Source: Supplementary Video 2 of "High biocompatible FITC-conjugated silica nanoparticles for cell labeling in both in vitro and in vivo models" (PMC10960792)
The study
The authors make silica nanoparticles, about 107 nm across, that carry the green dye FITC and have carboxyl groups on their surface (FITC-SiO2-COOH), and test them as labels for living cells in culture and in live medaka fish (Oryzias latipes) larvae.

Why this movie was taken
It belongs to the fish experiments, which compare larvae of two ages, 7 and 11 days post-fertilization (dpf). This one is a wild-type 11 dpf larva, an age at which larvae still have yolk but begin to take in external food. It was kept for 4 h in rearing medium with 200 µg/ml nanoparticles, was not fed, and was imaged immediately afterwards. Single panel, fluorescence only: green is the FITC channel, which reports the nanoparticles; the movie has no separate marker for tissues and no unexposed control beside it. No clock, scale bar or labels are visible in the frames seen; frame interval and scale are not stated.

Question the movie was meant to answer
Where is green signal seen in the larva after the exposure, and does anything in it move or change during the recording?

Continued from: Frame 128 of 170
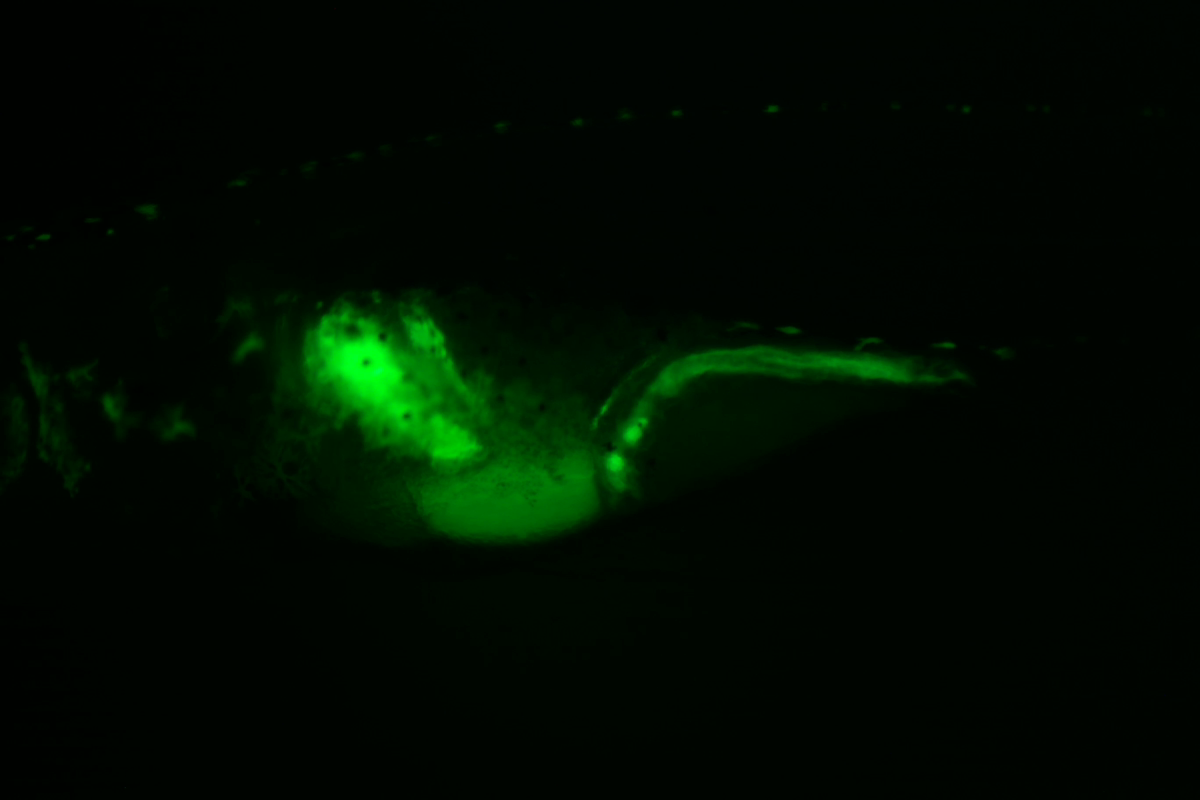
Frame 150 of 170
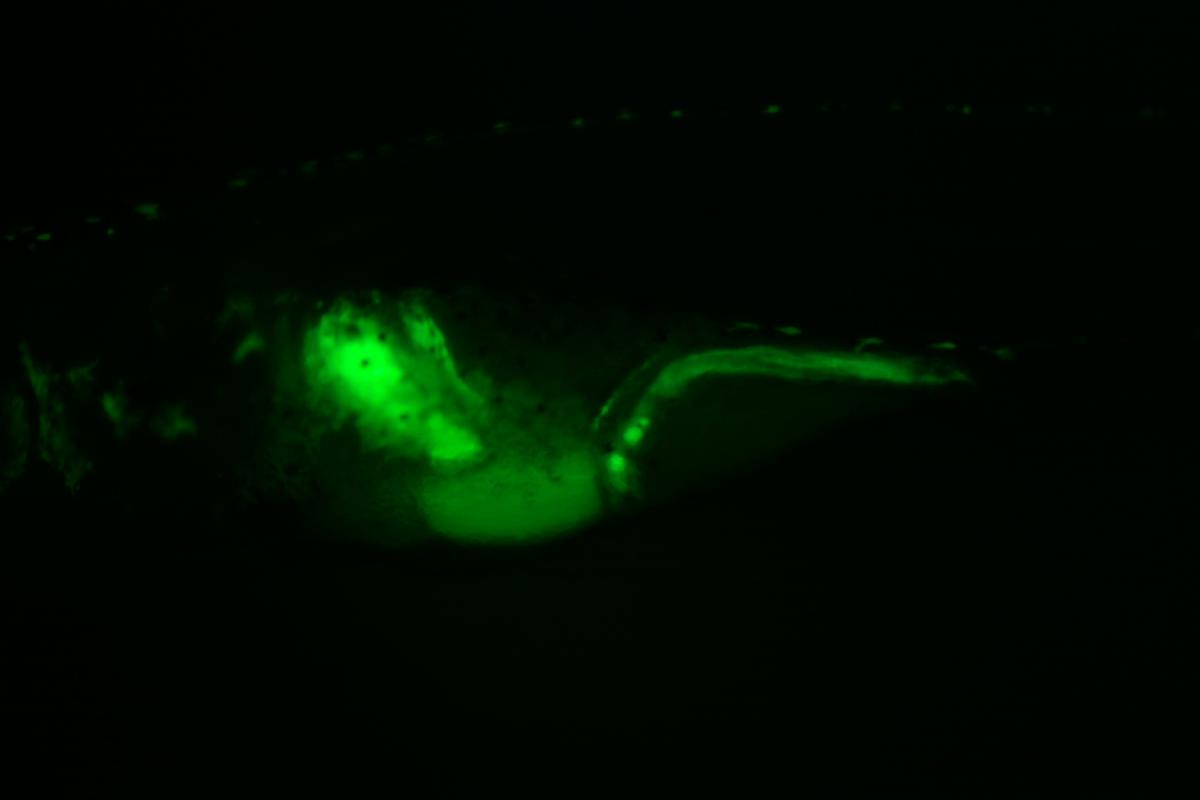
The anterior abdomen is caught in another throat stroke at the end of this interval, the third after those around frames 131 to 133 and 140 to 141, while the gut carries nothing toward the vent. In each stroke the dark dot over the middle of the bright mass, probably a melanophore, slips slightly toward the head and returns. In the stroke at frame 150 the folded band narrows a little, the front edge of the yolk sits slightly tailward and the throat patch loses its streaks, as at frame 25.

The dot and yolk edge shift in opposite directions while the back spots of the trunk nearly hold still, so the tissue is being deformed locally and not carried by whole-body movement; tissue tilting through focus may exaggerate it. The throat patch again moves several times farther than the anterior mass, so breathing or swallowing strokes remain the likeliest cause.

The hindgut shows no further wave. Its tip at the vent draws very slightly toward the head around frames 143 to 146 and relaxes, perhaps a small movement of the anal region, but nothing is seen leaving. Signal does not visibly spread into the trunk.

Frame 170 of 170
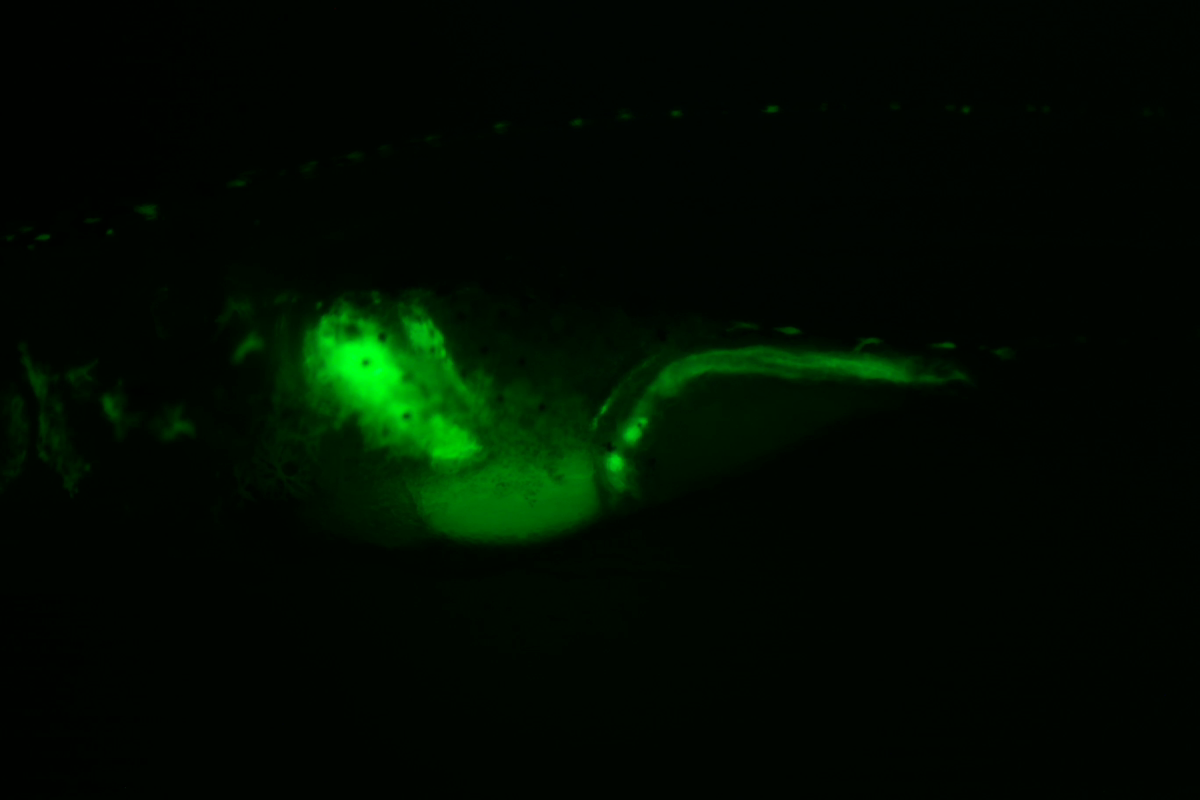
The stroke seen at frame 150 relaxes within a few frames, and one more follows around frames 158 to 161 before the front of the abdomen rests to the end. Each time, the dark dot over the middle of the bright mass, probably a melanophore, settles back, the folded band broadens, and the front edge of the yolk returns slightly toward the head. The branched cell ahead of the yolk and the throat streaks end clear. This elastic return fits passive tissue pulled by a throat that makes a breathing or swallowing stroke about every eleven frames.

Across the movie, the strongest signal stays in the probable anterior intestine and the hindgut. The hindgut contracted once, at frames 69 to 84, and its contents returned almost to where they began; there was no net propulsion and no visible spread into the trunk. Over the recording the hindgut dimmed smoothly by about a quarter, the yolk by about a seventh and the anterior mass by about a twentieth, as bleaching would do; the unequal rates may mean that these signals differ in dye, density or surroundings. That fits swallowed particles retained in an occasionally active gut, but without an unexposed control it cannot exclude autofluorescence, and slow or faint uptake across the gut wall would be missed.

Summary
A medaka larva with yolk can still swallow water, so suspended particles can reach its gut, where muscle mixes contents and pushes them to the vent. From frame 1, the strongest signal lies in the anterior abdomen, probably the intestine, and in a tube running to the vent, most likely the hindgut. Weaker signal marks the probable yolk, the pharyngeal and gill region, and probable pigment cells.

Three movements occur. First, the throat makes a reversible stroke about every eleven frames (for example frames 25, 36, 55, 77, 99, 150 and 160), after a pause from about frame 5 to 22. It pulls the anterior gut along and blurs it, and is probably breathing or swallowing. Second, a smaller, faster flicker at the front of the yolk continues through that pause and may be the heart. Third, the hindgut contracts once: its bend narrows by about an eighth at frames 69–75, a weak wave runs partway to the vent by frame 81, and the tube relaxes by about frame 95. Separately, the whole larva jerks at frame 23. Without a frame interval, neither rates nor duration are known.

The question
The movie answers this partly. It clearly shows where green signal lies: brightest in the probable anterior intestine and hindgut, and weaker in the yolk, head patches and midline spots (frames 1, 62, 170). Signal does move: it is tugged by each throat stroke (compare frames 25 and 62), and hindgut contents are displaced both ways by one contraction (compare frames 62 and 75). The displaced contents return almost to their places, so there is no net transport, and no spread into the trunk is visible between frames 1 and 170. Brightness falls smoothly, by about a quarter in the hindgut, a seventh in the yolk and a twentieth in the anterior mass, most simply by bleaching. The movie cannot say how much signal is nanoparticle, because there is no unexposed larva for comparison and yolk, pigment cells and gut contents may autofluoresce, as the gallbladder of medaka larvae does (PMC1665399). Nor can it cleanly separate lumen from gut wall, or exclude uptake that is faint or slow.

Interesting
First, the hindgut contraction starts at the bend, parts the contents and sends a ripple tailward (frames 69–84). In zebrafish larvae, waves descend and ascend from a contraction site (PMC8821699), so this is probably gut muscle that stirs more than it propels. I am confident that the local squeeze happened once, and moderately confident that it is peristaltic. Longer, timed imaging, with enteric neurons blocked in siblings, would test this.

Second, throat strokes repeatedly tug the anterior gut (frames 25, 36, 150) while the yolk flicker runs independently. Breathing or drinking may therefore mix gut contents passively. I am confident that the strokes recur and centre on the throat, and only moderately that they are breathing or swallowing. Fast imaging of mouth, gill covers, heart and gut together would settle it.

Third, the hindgut fades several times faster than the anterior mass without changing shape (compare frames 1 and 170). Dye in the hindgut may be thinner or in different surroundings, or part of the anterior signal may be autofluorescence from liver, bile or gut lining. Confidence in any one is low; spectral imaging, unexposed siblings bleached under the same light, and a chase in clean water would separate them.

